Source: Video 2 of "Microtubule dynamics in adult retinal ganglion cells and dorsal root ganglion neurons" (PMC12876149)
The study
The authors culture two kinds of neuron from the same adult female Sprague-Dawley rats, retinal ganglion cells (central nervous system) and dorsal root ganglion (DRG) neurons (peripheral), and compare microtubule growth in their neurites as they regrow in the dish.

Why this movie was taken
It is the DRG example. Dissociated DRG neurons were electroporated with EB3-GFP, plated on poly-L-lysine and laminin, and filmed 1 day after transfection, with no other treatment. EB3-GFP binds the growing plus ends of microtubules, so a growing end can appear as a small moving bright spot ("comet"). Single panel, one greyscale channel (EB3-GFP), spinning disk confocal, 100x oil objective. The methods give one frame every 3 s for 3 min, which fits the 61 frames. No clock or scale bar is seen in the first and last frames. The file has no caption of its own; it is identified from its number and the figure legend.

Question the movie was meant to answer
How many EB3 comets are there in the neurites of DRG neurons, how fast do they move, and in which direction?

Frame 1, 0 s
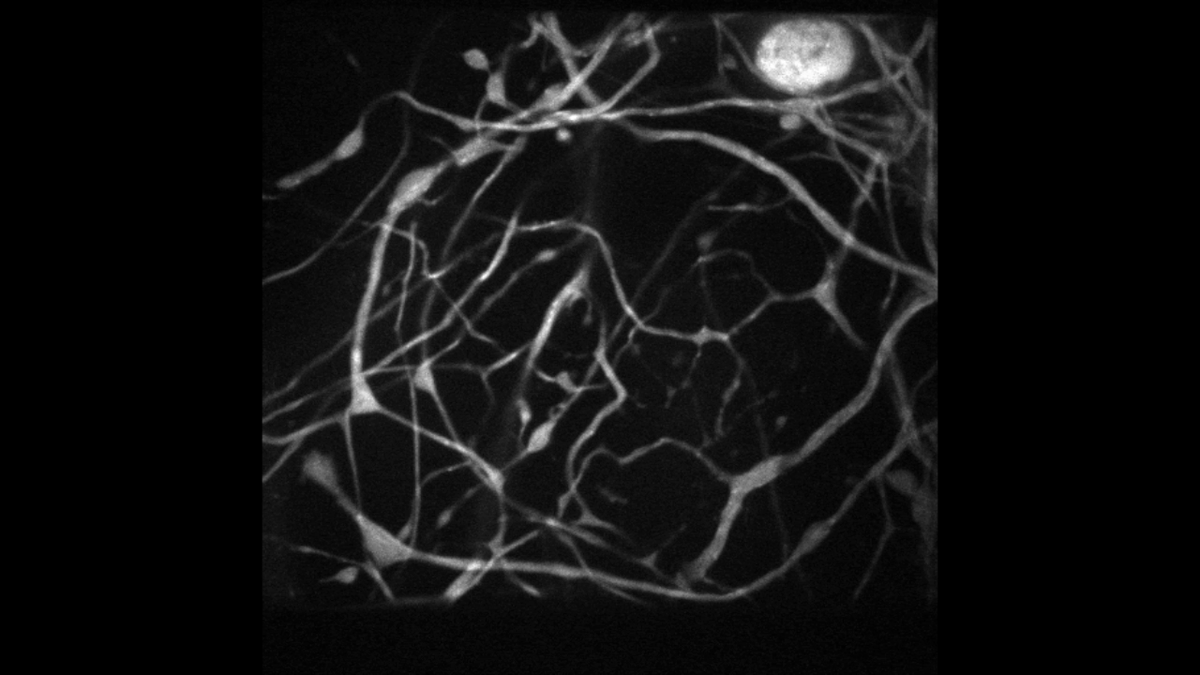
These are adult sensory neurons regrowing processes in the dish after dissociation cut off their original axons. Each neurite is supported by overlapping microtubules, which act as struts and as tracks for motor-driven transport. Their plus ends alternate between growth and collapse, and EB3 binds the freshly added tubulin at a growing end, then lets go as that lattice matures. A comet therefore reports polymerisation, not a travelling cargo. In axons studied elsewhere, most plus ends point away from the cell body, so comets should run mainly outward; the movie tests their number, speed and direction here.

At the start, the neurons have already built a dense network of thick and thin neurites, with triangular branch points and spindle-shaped swellings. EB3-GFP fills these processes almost evenly, so much of it is probably unbound in the cytoplasm, and the wide swellings look bright partly because they hold more volume. The bright, mottled oval body is probably a small cell body or a nucleus. Some neurites contain short brighter stretches, which could be growing ends, bundled microtubules or overlapping processes; only movement can separate these. Because the neurites cross and few can be traced to a cell body, outward and inward will be hard to assign.

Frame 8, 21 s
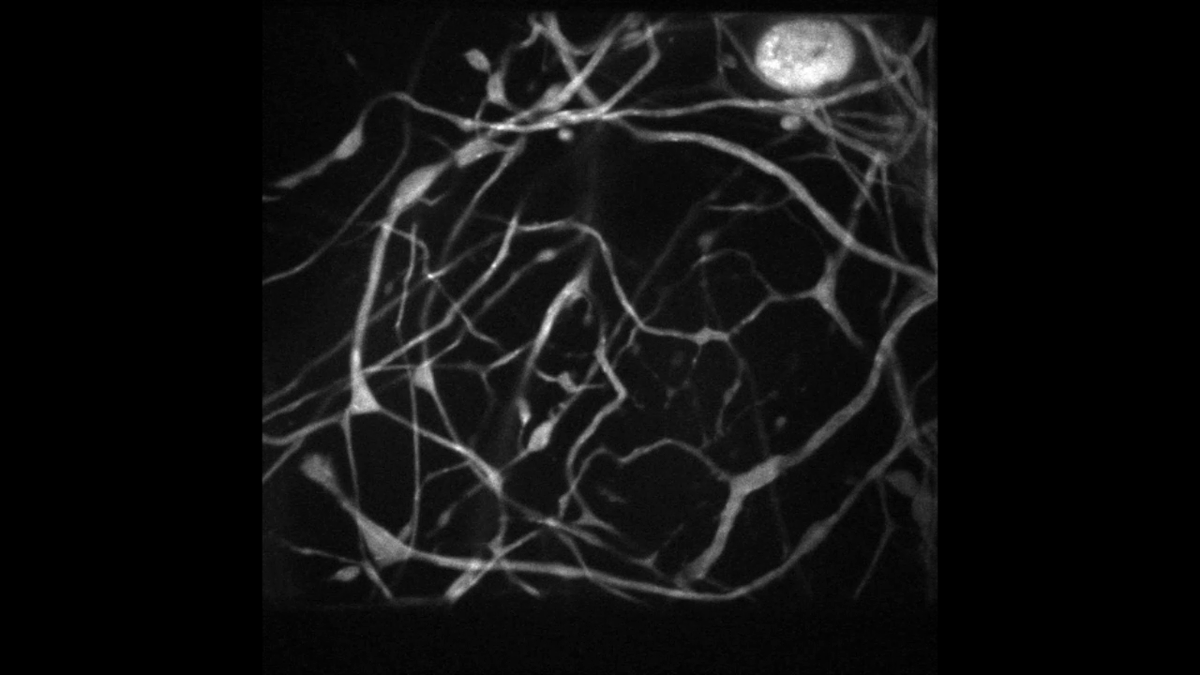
Microtubule plus ends are growing inside neurites that hold their shape, and in several neurites single growing ends can be followed, so this is extension of the microtubule scaffold within existing processes. In the thin neurite below the spindle-shaped swellings, an EB3 comet stands midway along the shaft at 12 s and has reached the junction with the swellings by about 18 to 21 s. In the neurite that meets the arched one, the bright stretch present at the start travels away from that junction before fading, as expected if EB3 rides a growing end and then leaves the maturing lattice.

The large spindle-shaped swelling is the most active site: from 3 to 15 s bright points and a short streak run along and across it, toward the shaft and toward its side wall. The wide volume apparently gives microtubules room to grow obliquely.

The crossing of two thin neurites and the zone just above the large triangular branch point stay bright in place, so overlap or dense bundles probably contribute there. Whether these directions are outward cannot be read, because no cell body is seen at the base of these neurites.

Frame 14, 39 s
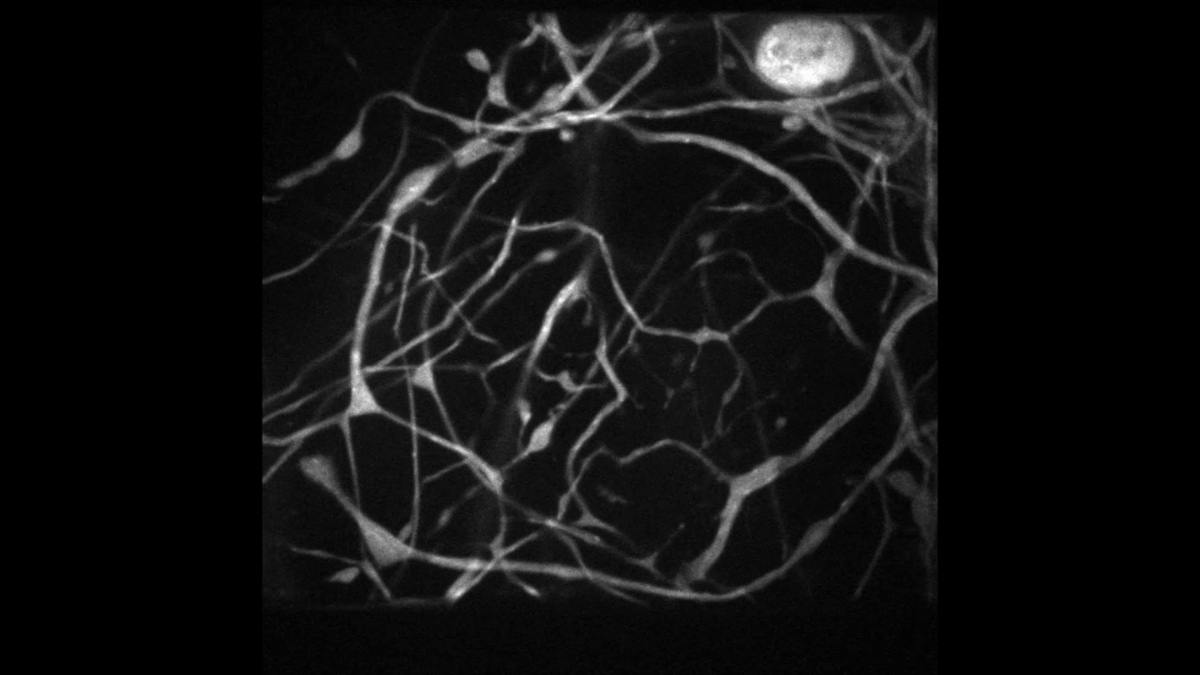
Microtubules keep growing in one preferred direction within each thin neurite, while the neurites themselves do not advance. A comet leaves the crossing of two thin neurites and moves along one of them toward the thick shaft between about 15 and 45 s, and the crossing loses brightness as it goes. The crossing therefore held a growing end on top of the summed signal of two neurites. In the neurite that meets the arched one, a comet runs down the far half of the shaft, away from the junction, from about 30 s, and a compact EB3 spot enters the junction end at 36 to 39 s. In the branch leaving the large triangular branch point toward the central part of the network, comets also run away from the branch point.

In the large spindle-shaped swelling, a comet slides along one margin toward the shaft from 24 to 33 s, and another point forms within it by 39 s. By contrast, a small swelling beside the central spindle-shaped one holds a bright spot from about 24 to 33 s that stays almost in place before dimming, which fits a stalled plus end or EB3 pooled in a locally thicker volume.

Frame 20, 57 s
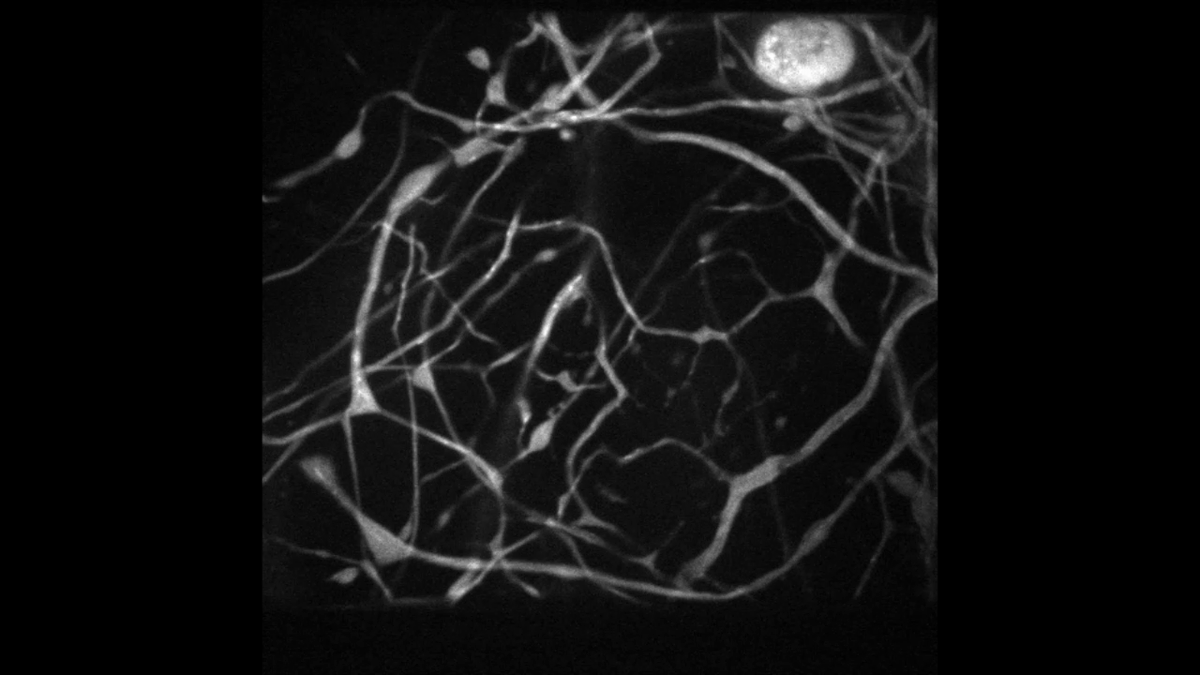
Microtubules are growing away from the junction in the neurite that meets the arched one, and this can now be followed directly. The EB3 spot at the junction end at 39 to 42 s moves steadily down the shaft through 57 s, while two further comets start nearer the bend and run the same way. In the arched neurite, a comet appears at about 48 s and moves toward the same junction. Growth along the arch and then down the meeting neurite would suit one continuous process with a single polarity, though the two could be separate neurites that touch.

In the large spindle-shaped swelling, a comet elongates into a streak from 39 to 45 s and stops at the side wall, so some plus ends there grow out to the cell edge and are lost instead of entering the shaft. The crossing of two thin neurites stays dim through this interval, consistent with the earlier comet having left it.

The thick central process keeps a bright stretch, but small comets move within it. From about 48 to 57 s one runs toward its end nearest the arched neurite, while others run the opposite way. This shaft therefore holds microtubules of mixed polarity, or two overlapping neurites.

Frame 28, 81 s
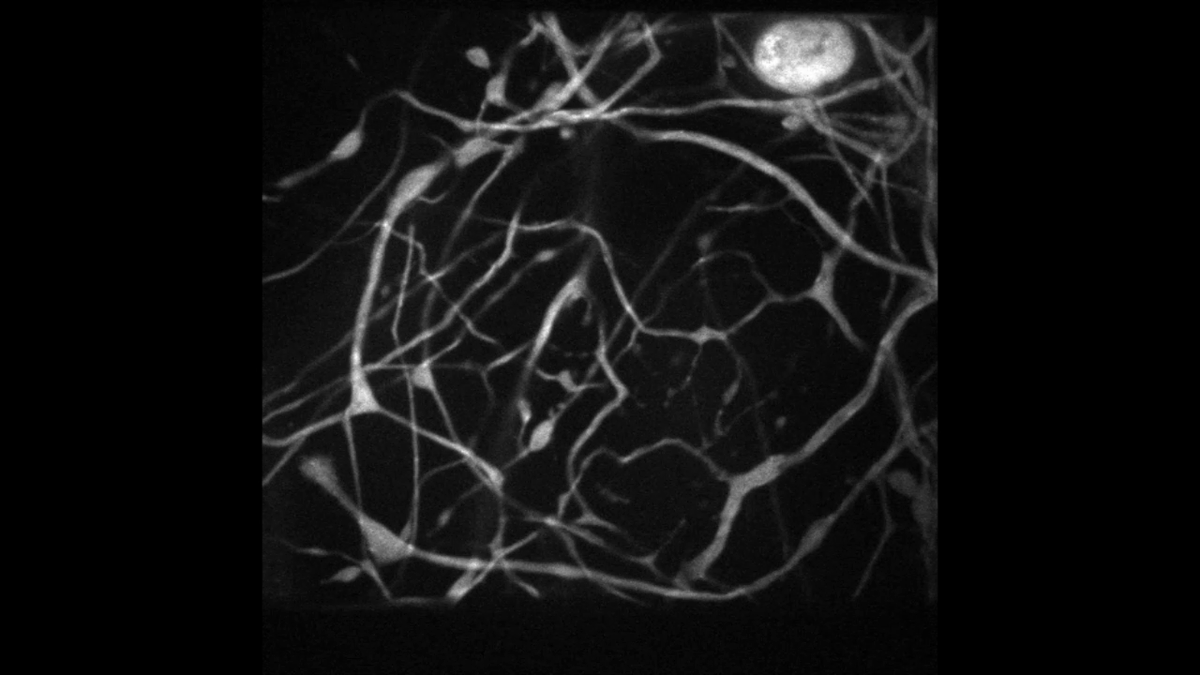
Growing microtubule ends keep travelling through the thin neurites while EB3 signal falls at one end of the thick central process. In that process, a comet moving toward the end nearest the arched neurite reaches it at about 60 s, after which this end loses roughly a fifth of its EB3 signal by 72 to 81 s. The middle of the shaft dims far less and the outline hardly changes. Loss of growing ends from that part explains this, although the end also leaves the focal plane, so a slight focus change could add to it.

In the neurite that meets the arched one, two comets continue away from the junction, the brighter standing out at about 75 s and fading by 81 s. In the thin neurite below the spindle-shaped swellings, another comet covers most of the visible shaft from 57 to 81 s, again toward the swellings. That repeated direction marks a uniformly oriented array.

The crossing of two thin neurites brightens again from about 72 to 78 s. Its neurites still overlap, so the repeated rises and falls report EB3 passing through on top of a constant overlap signal. The main shafts keep their layout.

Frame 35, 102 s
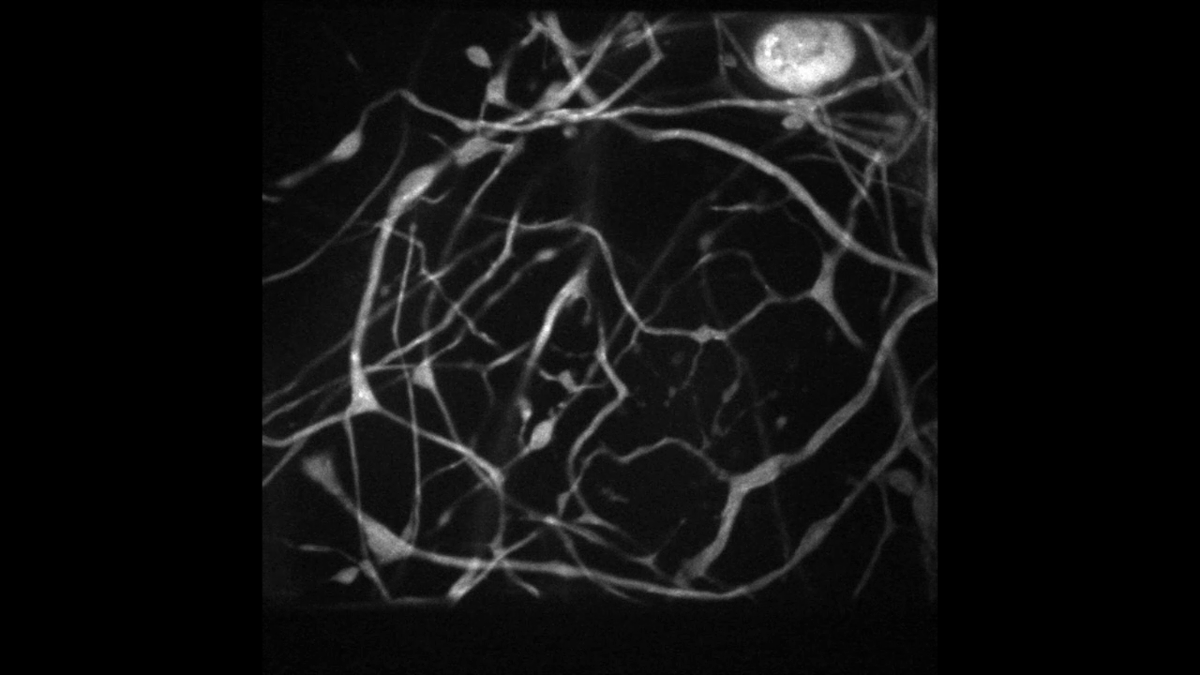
Plus ends continue to grow along the same one-way routes, and the thick central process regains growing ends. Its end nearest the arched neurite recovers much of its lost EB3 signal between 84 and 96 s, while one comet moves toward that end and another moves away from it. Fresh growth therefore explains the return at least in part. The opposed comets again point to mixed polarity or two overlapping neurites there.

Growing ends also pass through the wide parts of the neurites. In the large spindle-shaped swelling, bright points appear at 96 to 99 s along one margin and shift toward the shaft by 102 s. Further along the same shaft, a comet moves through the bright zone toward the large triangular branch point, where bright points stand at about 96 to 102 s. Growth into a branch point lets microtubules reach the branches beyond it; in other cultured DRG neurons, EB3 comets either stop at or cross the axon's branch point [PMC11850000].

In the branch leaving the triangular branch point, one comet seen since about 30 s still runs away from it. The thin neurite below the swellings carries two more comets toward the swellings.

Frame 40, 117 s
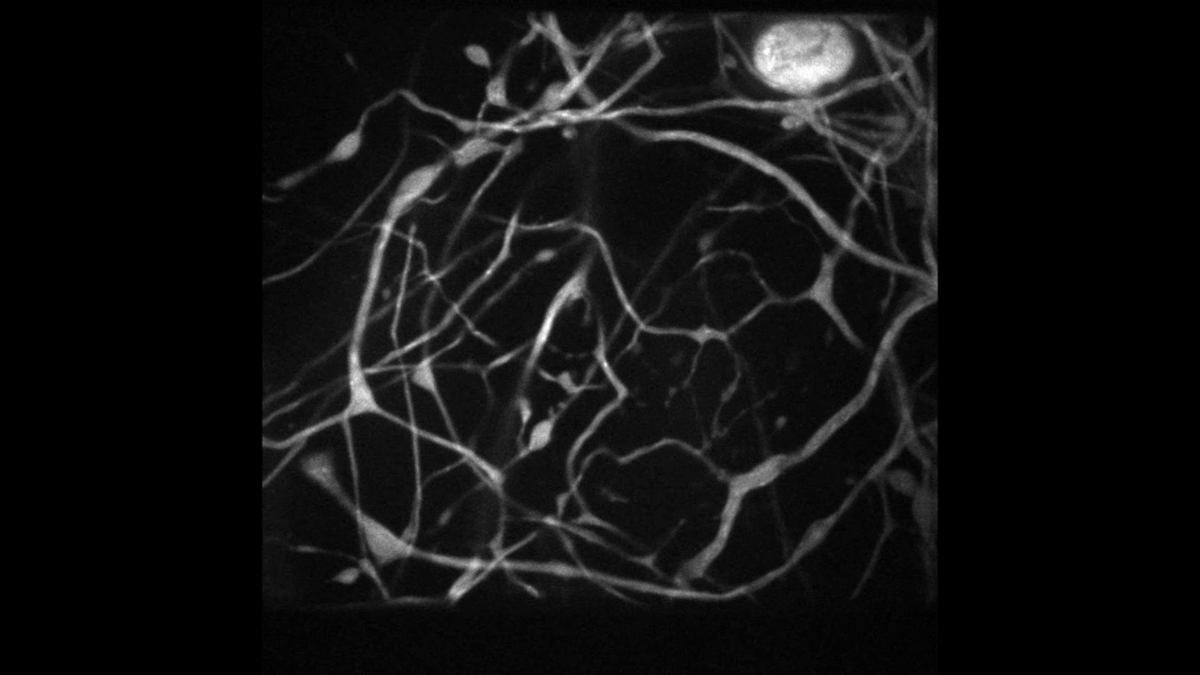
Microtubule growth into the large triangular branch point ends, or its growing ends pass on. EB3 forms bright points there at 102 and 105 s, which weaken by 108 s and leave an almost even signal from 111 s, without a change in the shape of the branch point. A comet had been moving along the shaft toward this site until about 108 s, so the points probably include ends that arrived from the shaft. None can be followed out into a branch, so stopping and crossing remain equally possible.

In the bent neurite, the point standing out above the sharp corner at 117 s is a growing end already on the move: it appears at about 93 s and advances toward the corner throughout this interval. In the thick central process, the EB3-rich stretch dips slightly at about 114 s, and at 117 s a comet starts toward the end farther from the arched neurite.

Comets in the fine branch hanging from the small branch point on the arched neurite move toward the branch tip, so dynamic microtubules reach even the thinnest processes. The main shafts keep their layout.

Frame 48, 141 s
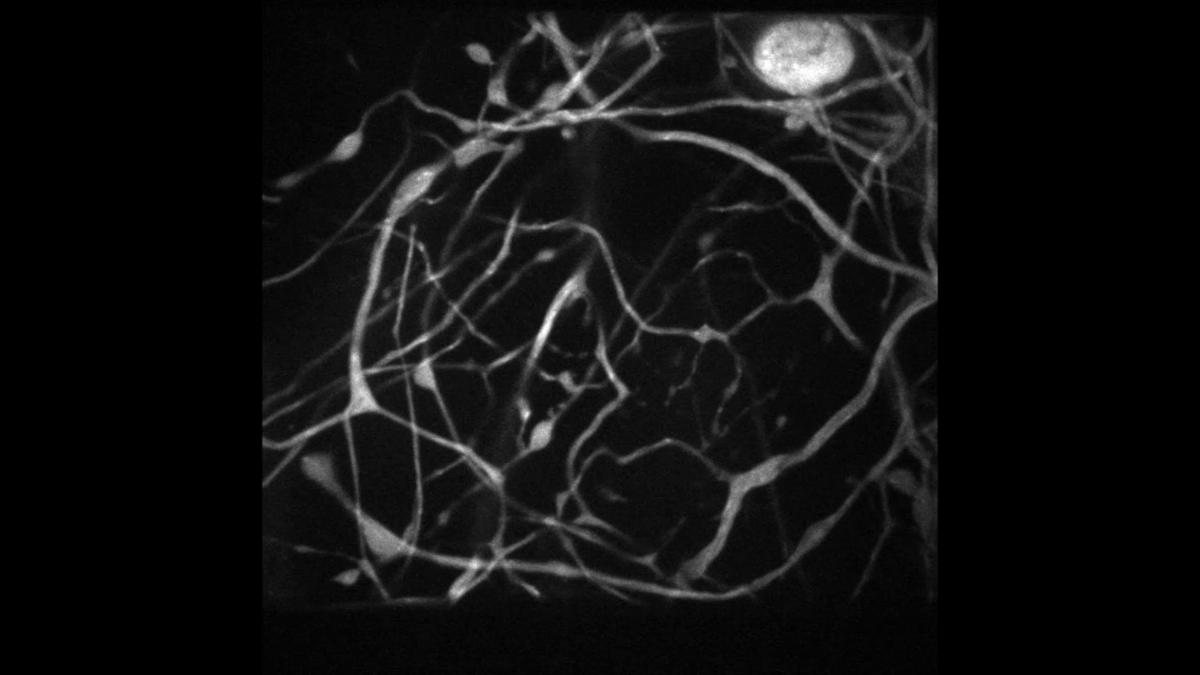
Microtubule plus ends advance steadily through thin neurites, each along its established direction. In the thin neurite leading out of the two-neurite crossing, beads seen from about 120 s are partly comets: one leaves the crossing and moves along the neurite toward the thick shaft, as an earlier one did at 15 to 45 s. In the bent neurite, the comet above the corner keeps advancing toward it. Two comets in the arched neurite run toward the junction, and several in the meeting neurite run away from it.

The thick central process stays EB3-rich, and its clearest event is a comet that moves from the bright stretch toward the end farther from the arched neurite between 117 and 141 s. The bright stretch extends that way as growing ends enter it, while the opposite end brightens only slightly. A dense microtubule bundle probably supplies the lasting background that the comet moves against.

In the large spindle-shaped swelling, new points appear along both margins from 135 to 141 s, renewing growth there. A compact spot at 132 s next to a swelling above the thick bundle lies in a neurite that overlaps that swelling, so it probably belongs to the neurite. The main shafts neither advance nor retract visibly.

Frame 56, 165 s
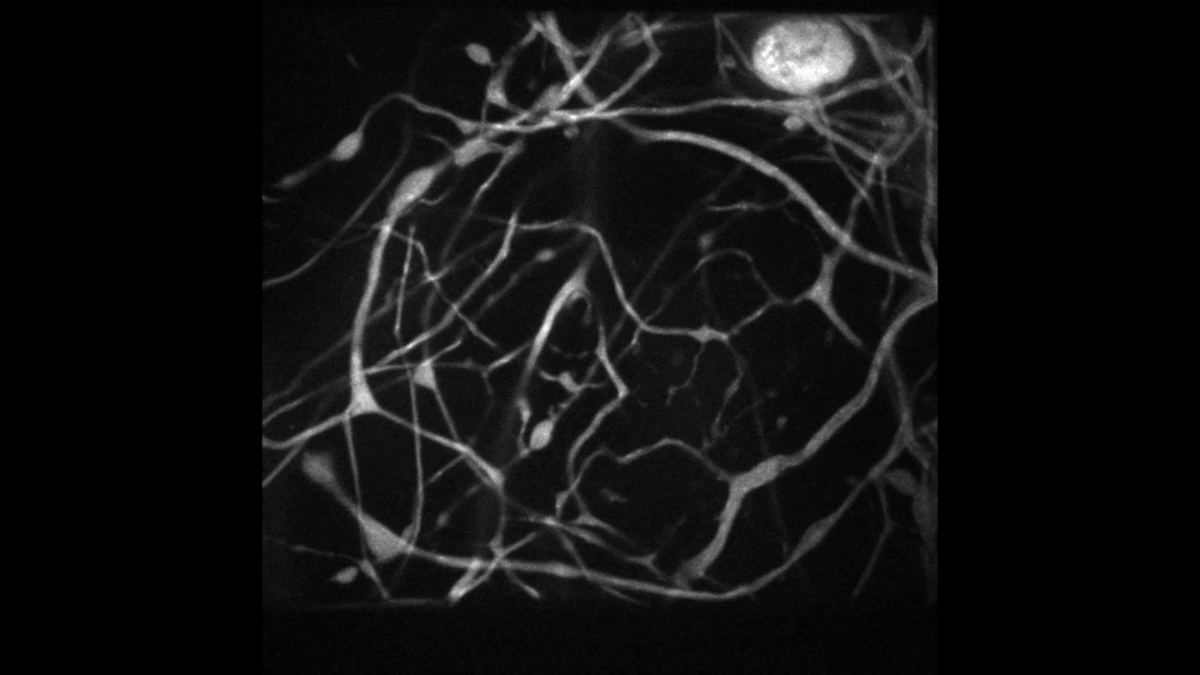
Plus ends cross and then leave the large spindle-shaped swelling in a fresh bout of growth. Points at 141 s become streaks along both margins by 150 s. The one near the outer wall fades at about 153 to 156 s, while another along the opposite margin brightens from about 159 s and lies closer to the shaft by 165 s. The swelling therefore acts as a passage in which some ends are lost at the wall and others are guided toward the exit.

In the neurite that meets the arched one, a compact EB3 spot enters the junction end at about 150 s and moves slowly into the shaft, while three more comets travel along the far half, all away from the junction. The repeated passage of ends in one direction fits a uniformly oriented microtubule array.

In the thick central process, a comet continues to the dim end farther from the arched neurite, arriving by about 162 s, while the bright stretch stays behind it. The stretch is therefore probably a dense bundle or more cytoplasm, with true comets superimposed. The neurites do not visibly extend or retract.

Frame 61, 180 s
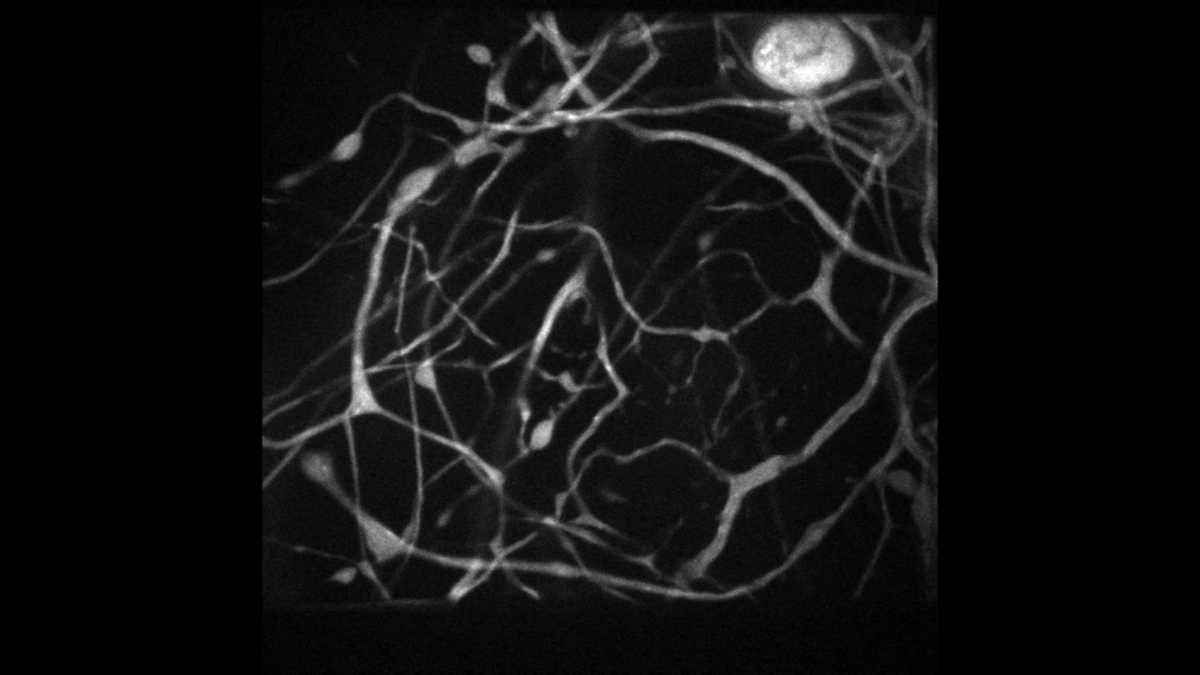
Microtubule plus ends keep polymerising to the end of the recording, still along one direction in most neurites. In the neurite that meets the arched one, comets near its bend at 168 s and near its far end at 174 to 180 s both advance slowly away from the junction. In the bent neurite, one comet reaches the sharp corner at about 170 s; by 180 s a new one stands above the corner and another moves on beyond it, so growth follows this sharp turn in the process without reversing. In the large spindle-shaped swelling, the comet along the margin moves closer to the shaft until about 171 s and is gone by 177 s.

The thick central process stays EB3-rich in the same place, as a stable bundle or larger volume would.

Over three minutes, this regrowing network renews its microtubules through many separate bouts of growth while its main shafts stay put. Each neurite has a preferred direction, as expected of axon-like arrays with plus ends pointing outward [PMC11850000, cultured DRG neurons]. Outward cannot be confirmed here, because no clear cell body is seen at the base of these neurites.

